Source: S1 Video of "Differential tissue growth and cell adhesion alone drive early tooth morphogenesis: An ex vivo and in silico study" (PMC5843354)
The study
The authors build a 3D cell-based computer model of the mouse first molar from bud to cap stage, and compare it with published cell tracking and with mechanical perturbation of real tooth germs.

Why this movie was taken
It is the tissue-separation experiment. Six E14.5 first molar germs (NMRI mice) were cut into thick frontal slices (about 400 µm) and laid flat, cut face up, in a glass dish of dispase II with a little DNase I. Dispase digests extracellular matrix, including the basement membrane between epithelium and mesenchyme. At cap stage the epithelium has two lateral folds, the cervical loops; dental mesenchyme lies between them and follicular mesenchyme outside. There is no fluorescent marker; the slices were filmed on an Olympus SZX9 microscope. All six are in one field, in differing orientations. One frame every 20 s, 40 min in total; no clock is printed. Scale bar 200 µm.

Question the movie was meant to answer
Do the epithelium and mesenchyme change shape or position when the attachment between them is digested, and if so how and when?

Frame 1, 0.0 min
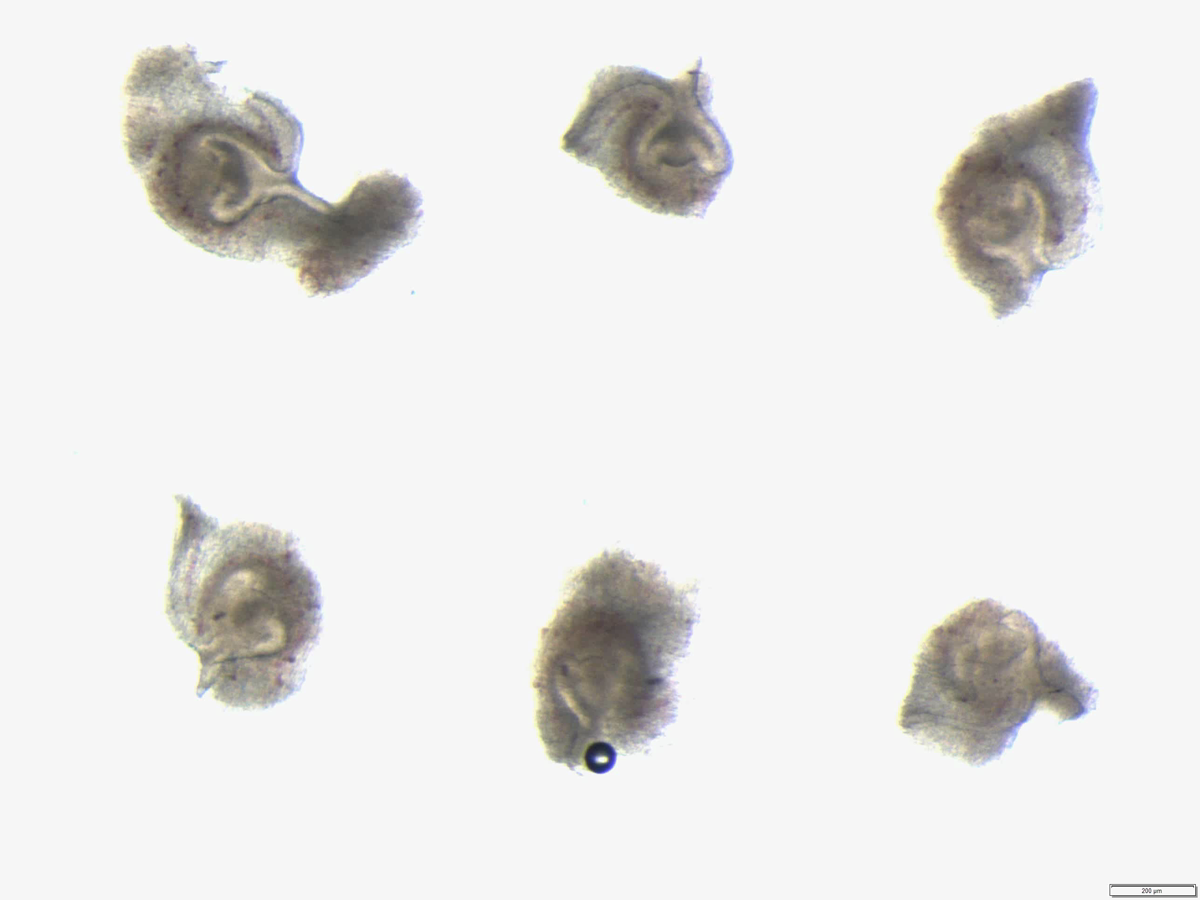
Each slice holds a cap-stage molar caught between two tissues that build the tooth together. The epithelium is a cohesive sheet, its cells joined by cadherin junctions, hanging from the oral surface by a stalk and folded at its margins into two cervical loops. Condensed dental mesenchyme (the future papilla) fills the hollow between the loop tips, while follicular mesenchyme wraps the outside. A basement membrane glues the layers together and can transmit force between them. Normally the loops lengthen around the papilla over a day or more, through growth and cell movement.

Dispase II mainly cleaves collagen IV and fibronectin, and can free intact epithelial sheets (PMC2751804), so most cell–cell contacts should survive at first. If either tissue stores tension or compression, losing the attachment should let it recoil within minutes, too fast for growth; if not, the layers should just loosen in place.

At the start the tissues still look attached. In the clearest slices, the epithelium forms a smooth, pale, continuous band with no gap along either face. The dark zone just inside the pale arms is probably the thick core of the cap, because the middle of the inner epithelium becomes the enamel knot (PMC6761786); the papilla lies beyond it. Specks in the surrounding mesenchyme are probably blood cells. The two lower slices nearest the bubble and scale bar show their epithelium poorly, so they will be weaker evidence.

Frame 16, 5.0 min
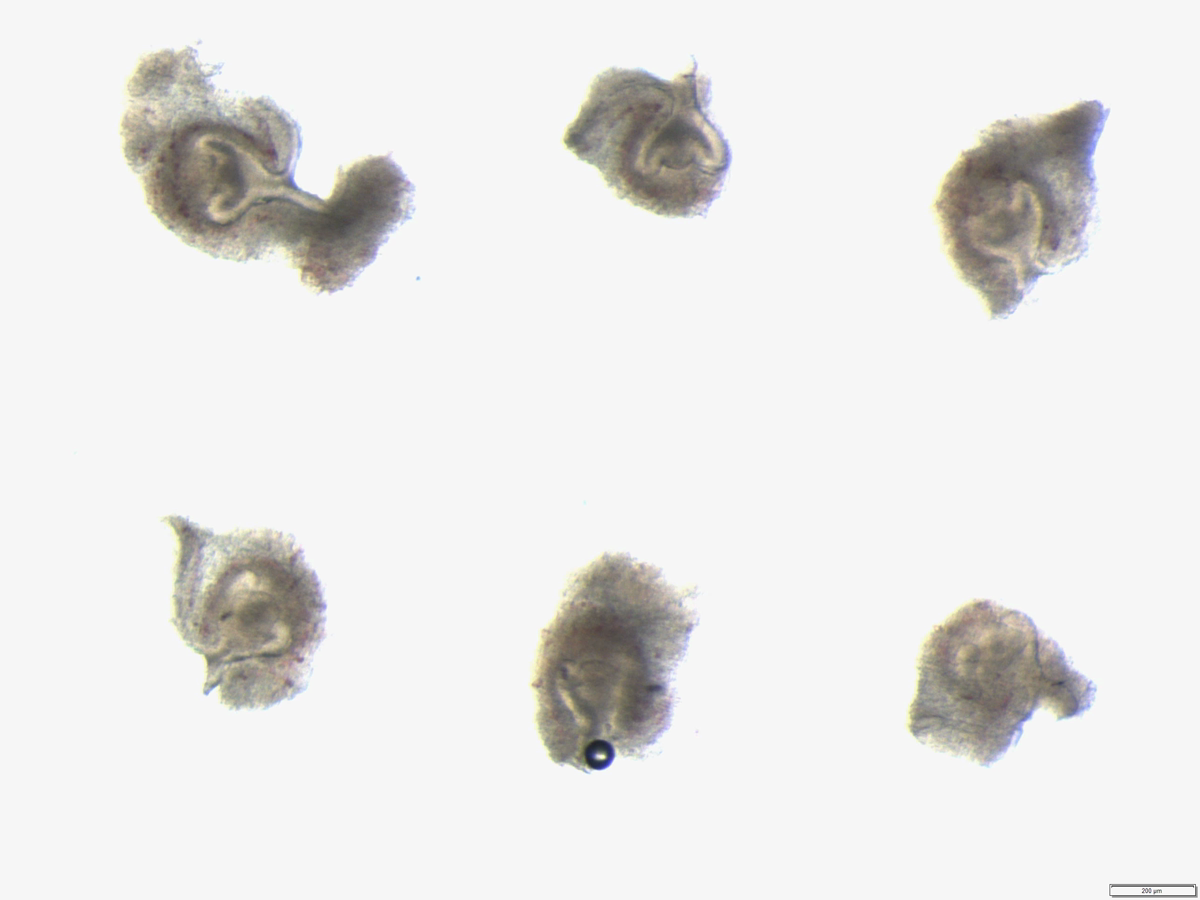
Dispase has begun loosening the slices, but the enamel epithelium is still folded around the papilla, with no wide gap on either face. The clearest early movement is in the outer tissue. In the upper-right and lower-left slices, pointed flaps at the cut edge swing by roughly 50 µm, and in the upper-left slice the tissue lobe beyond the stalk tilts. This shift builds gradually, and the slices do not all move the same way, so it is not stage drift. Probably the mesenchyme is relaxing or curling as its matrix weakens, though settling of a freshly cut slice could contribute.

The epithelium stands out more sharply in the three upper slices. In the top-middle and upper-right germs its arms look straighter and its loop tips more hooked. This may be the first loosening at the basement membrane, letting the sheet begin to change shape, but refocusing as the slice flattens could sharpen edges too. Large recoil has not occurred, so enough attachment probably remains to restrain the loops.

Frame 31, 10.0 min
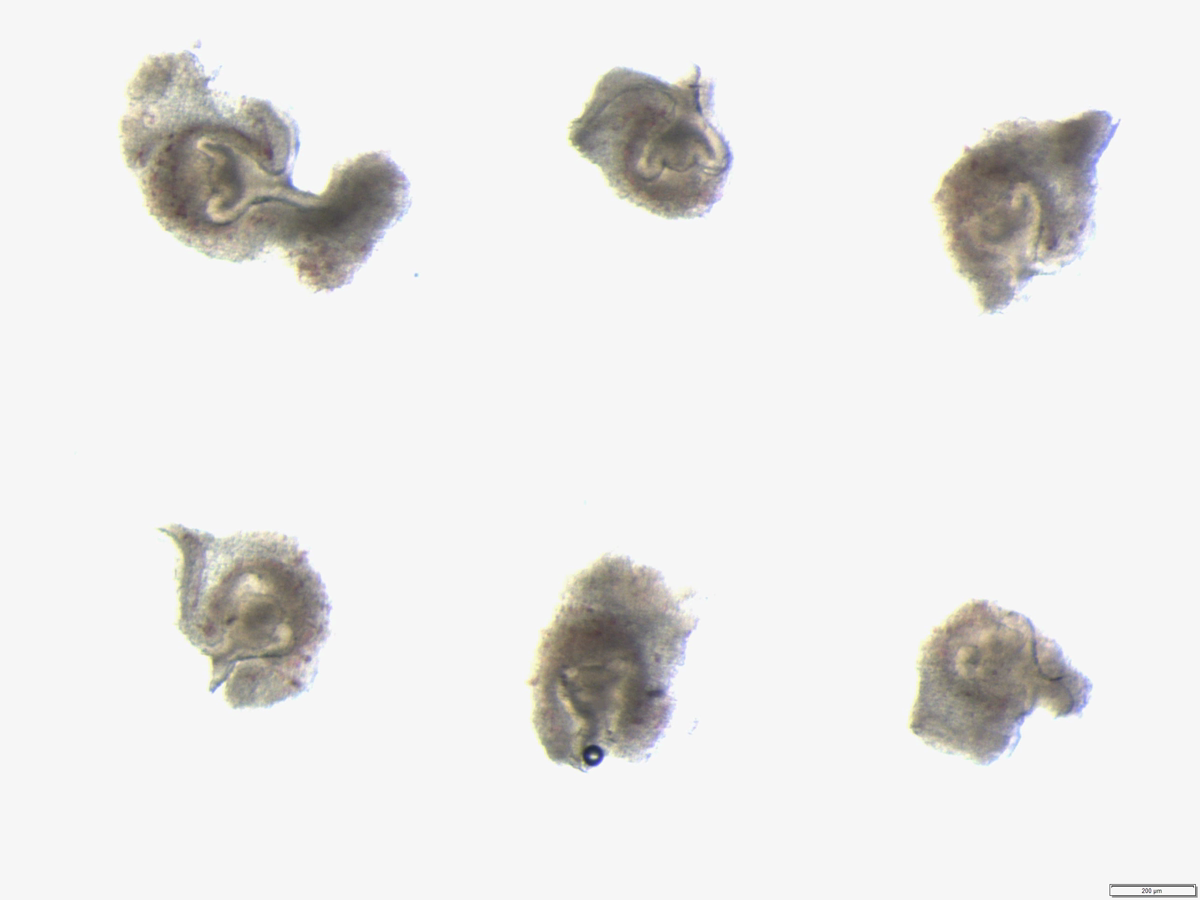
Dispase now seems to be opening the tissue boundaries, starting along free epithelial surfaces rather than letting the whole cap spring loose. In the lower-left germ, the mesenchymal lobe beside the stalk rounds up and draws back from the free spur of epithelium, deepening a narrow cleft. In the lower-middle germ a pale line begins to show along the outer face of one epithelial arm, near the stalk. In the upper-right germ, the outer face of one arm gains a sharper dark border against the follicular mesenchyme. The curved sheet edge beside the flap of the lower-right germ, already present at the start, stands out more clearly; it is probably oral epithelium. Exposed edges would plausibly be reached first, while enzyme must diffuse further into the folds.

The cervical loops still embrace the mesenchyme between them. In the top-middle germ the arms may be splaying slightly, but one arm of the upper-right germ has faded, so tilt or focus could explain such differences. The flap tips keep drifting, by about 20–35 µm, gradually and without a snap. Slow matrix digestion probably paces these first changes, with enough attachment left to hold the folds. The two poorer lower slices now show their epithelium better.

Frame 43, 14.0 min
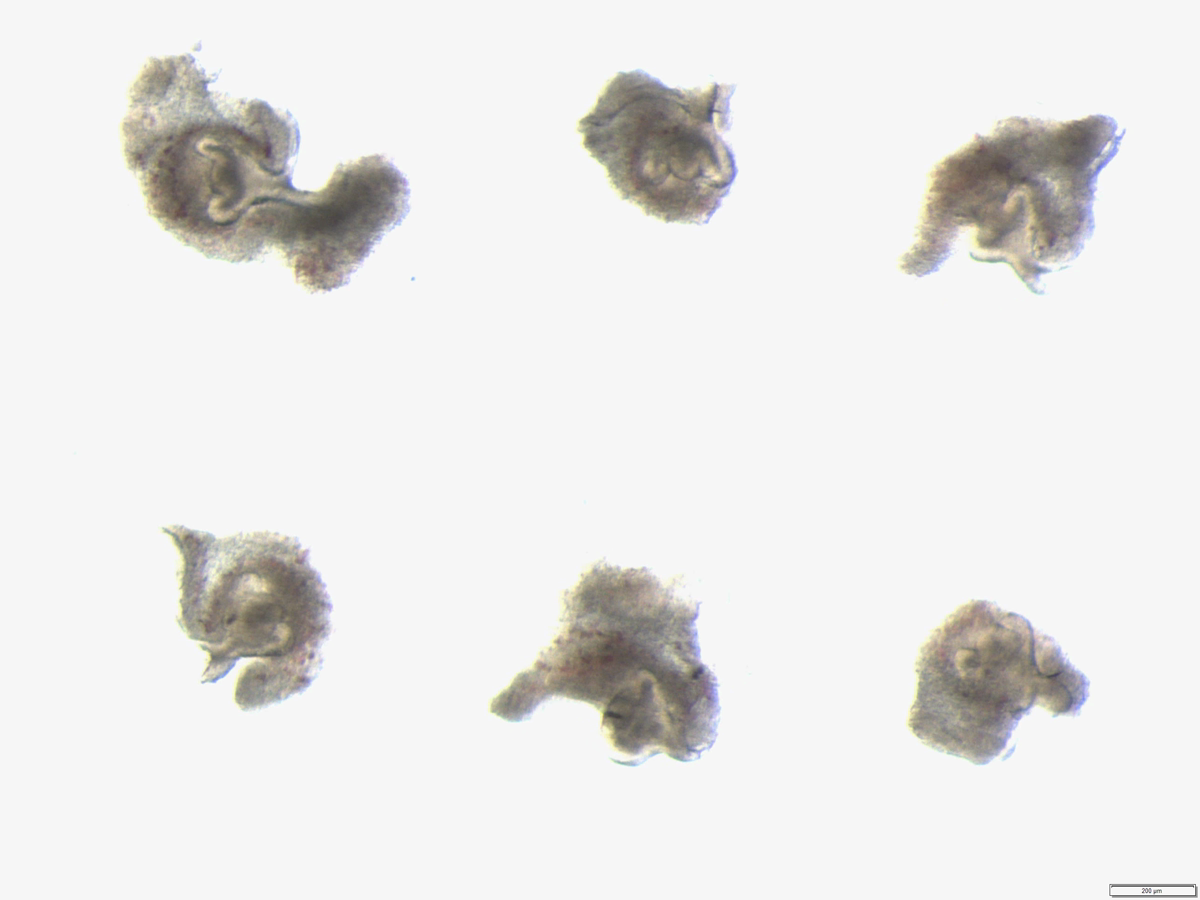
Dispase has now freed outer mesenchyme from the epithelium in several slices, and the release is mechanical. In the lower-middle germ, a slit opens at about 10.7–11 min partway along the outer face of one epithelial arm, while tissue at the stalk end still tethers the two layers. Within the next 20 s that tether parts, and the mesenchyme swings away, its tip travelling up to about 200 µm in under two minutes before it stops. The upper-right germ does the same later: its flap tip moves about 60 µm and then 130 µm in the last two 20 s steps. A smaller split widens beside the stalk in the lower-left germ.

This is far too fast for growth or migration. The outer mesenchyme was probably held bent around the cap under stored stress, or contracts along its outer side, and straightens once the basement membrane fails. The staggered timing argues against a common fluid disturbance, and the upper-right germ opens without a bubble.

The exposed lower-middle cap turns almost as a unit, its loop tips keeping roughly the same spacing, so the epithelium does not spring flat. The upper-left germ hardly changes, and the top-middle loops only take on rounder outlines. Digestion is gradual, but recoil is abrupt: attachment seems to hold until its last tether breaks.

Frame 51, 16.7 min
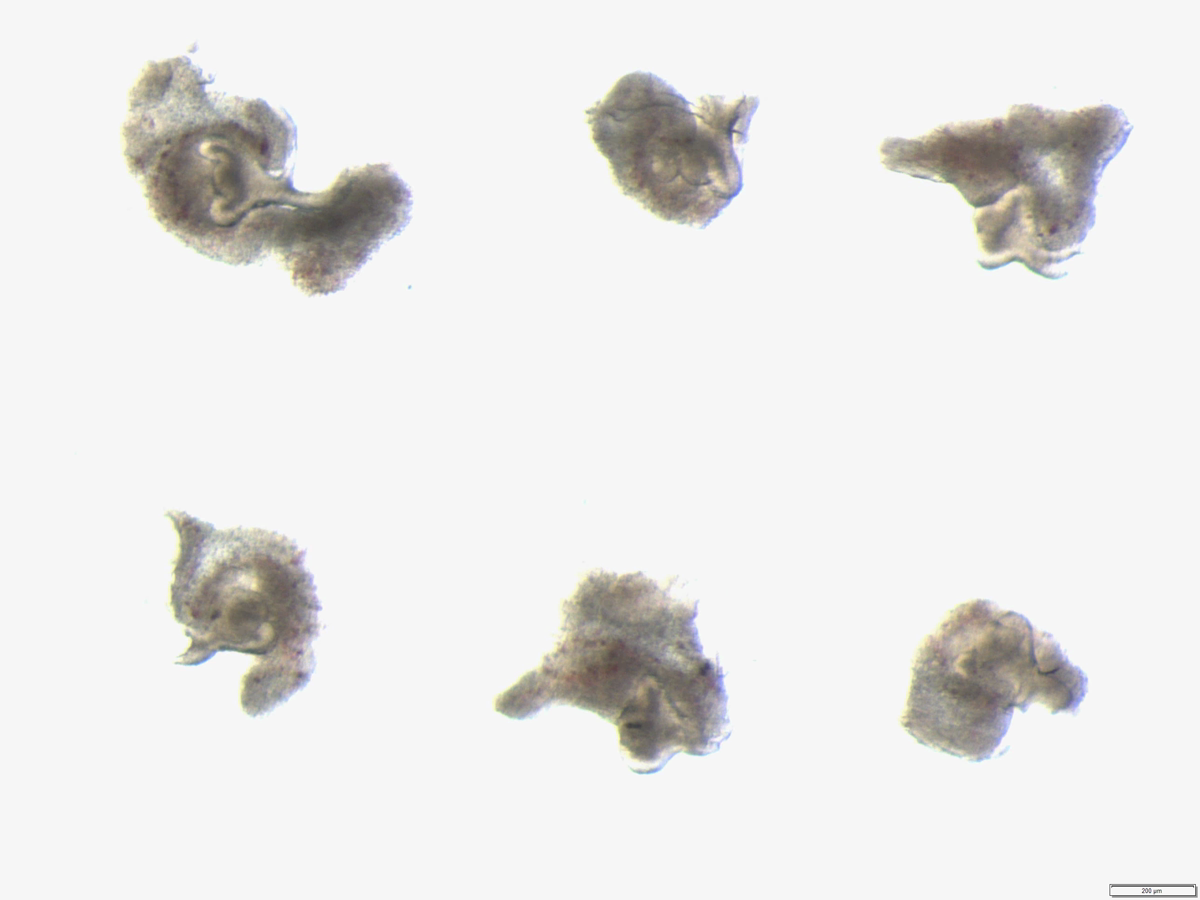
The upper-right germ continues its release, with motion like a bent tissue relaxing. The flap of mesenchyme unfolds away from the exposed epithelial arm, its tip covering about 80 µm in the first 20 s and roughly 280 µm in all, but slowing steadily to about 16 µm per 20 s by the end. This decay suggests stored elastic stress being spent against viscous drag. Active contraction could contribute, though it need not fade so smoothly.

The cap does not spring flat, but it changes: its one clear hooked loop opens into a gentler curve, and a dark seam appears along its inner face. The mesenchyme across that seam, probably papilla, is therefore parting from the epithelium too. The stalk end spreads into a wider free edge, so cell–cell junctions probably still hold the sheet together.

The top-middle germ also lets go on one side. From about 14.3 min a notch opens between its stalk and the mesenchymal lobe beside it, and by 16 min the lobe's rounded margin lies across the epithelium, overlapping it in depth. The lower-left germ follows more gently: mesenchyme beside the stalk swings outward and the free epithelial spur tilts the other way, widening the split. The lower-middle germ changes little in shape, suggesting its stress is largely spent. The upper-left germ has at most a thin opening beside its stalk.

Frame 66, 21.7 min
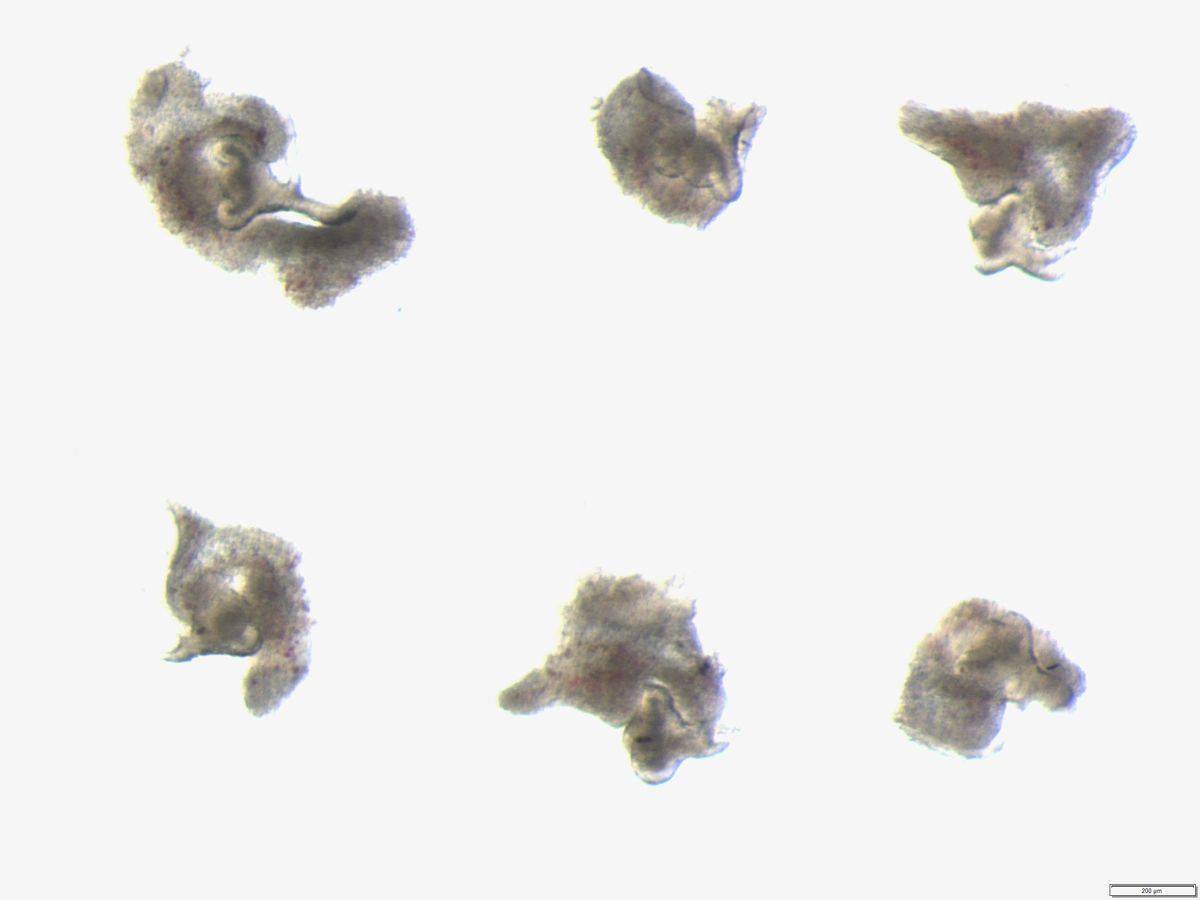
Dispase now releases the upper-left germ along one side of its stalk. From about 17 to 18 min a slit opens between the stalk epithelium and the adjacent mesenchymal lobe, then widens to roughly 20–30 µm as the lobe sinks away by some 40–70 µm. The slit is lens-shaped, closed toward the cervical loop and at the far end, so the stalk spans it like a bridge. Separation can therefore begin partway along an interface, probably where adhesion fails first, while the remaining attachments make this release slower than the free flaps' recoil.

The caps now also part from the mesenchyme they were folded over. In the upper-left germ a bright space opens between the inner side of one loop and the probable papilla; in the lower-middle germ a bright seam rounds a loop tip as the cap protrudes further; in the upper-right germ the inner-face seam sharpens. The lower-left cap gains a sharp rim and the lower-right lobe opens a small gap beside its stalk. The loops stay curled meanwhile, so the fold does not depend on continuous contact with papilla on these parts of the inner face; junctions or internal tension may hold it.

The upper-right flap creeps about 100 µm further and is almost still by about 20 min, perhaps as the matrix softens.

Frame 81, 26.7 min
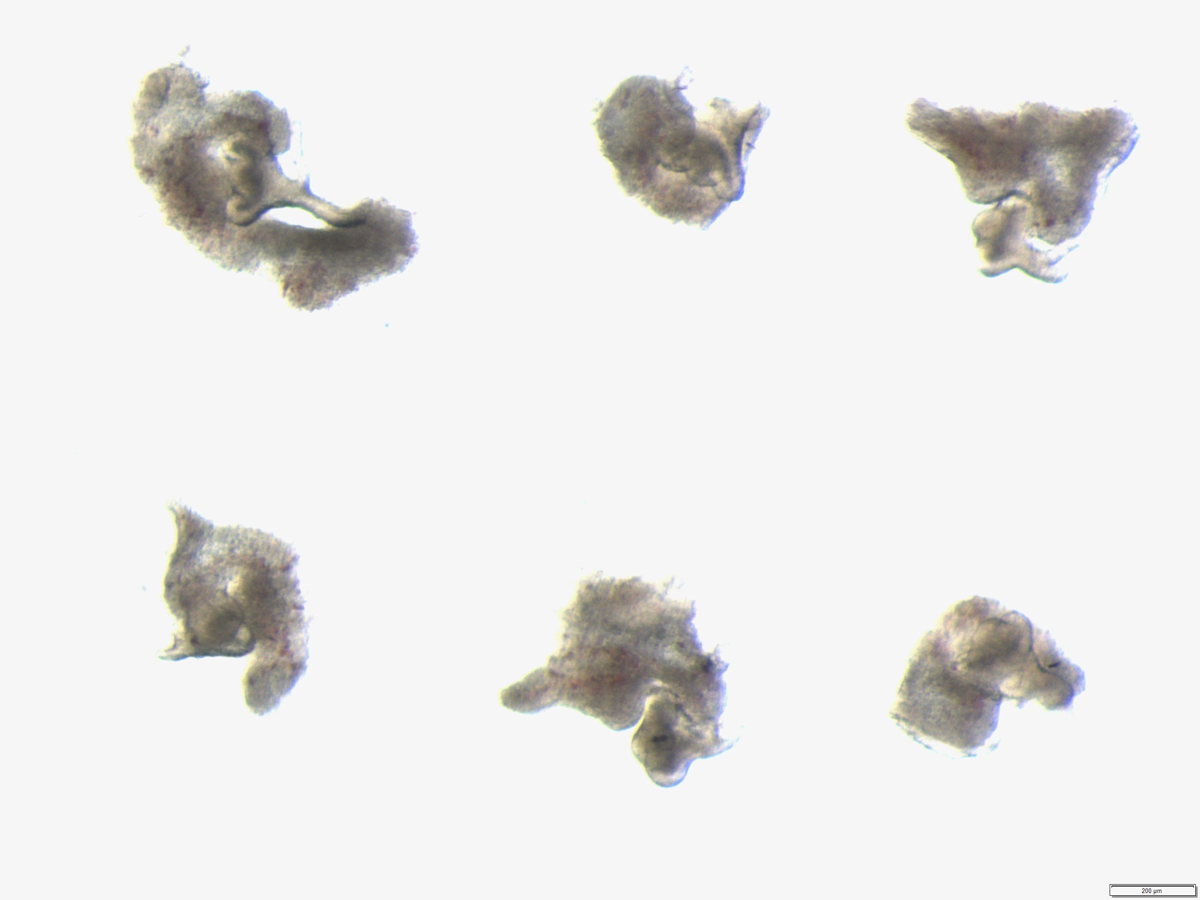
The systems have moved from rapid mesenchymal recoil to slower parting and reshaping, with the caps becoming rounder and keeping their folds. In the lower-middle germ, the cap draws into a thicker knob and the cleft between it and the neighbouring mesenchymal lobe deepens; that lobe faces the cap's inner side, so it probably includes papilla. In the upper-right germ a clear gap opens along the inner face, crossed by a thin strand, and in the top-middle germ a pale space begins to form beneath one loop. The cap of the lower-right germ bulges into a clearer dome. Cell–cell adhesion and cortical tension probably pull each freed sheet inward once matrix no longer holds its margins, although tilt could exaggerate the rounding.

In the upper-left germ the slit roughly doubles in width, to about 40 µm, and lengthens from about 100 to 140 µm, mostly by 24 min; its ends then hold. The loop and the facing papilla shift together by about 25 µm, so this is the slice moving, not the cap leaving its cup.

The top-middle germ slowly carries a thin edge of outer tissue about 90 µm toward the stalk, probably as it peels. The flaps already freed hardly move, suggesting that their stored stress is mostly spent, but the lower-right and top-middle lobes still rest against epithelium.

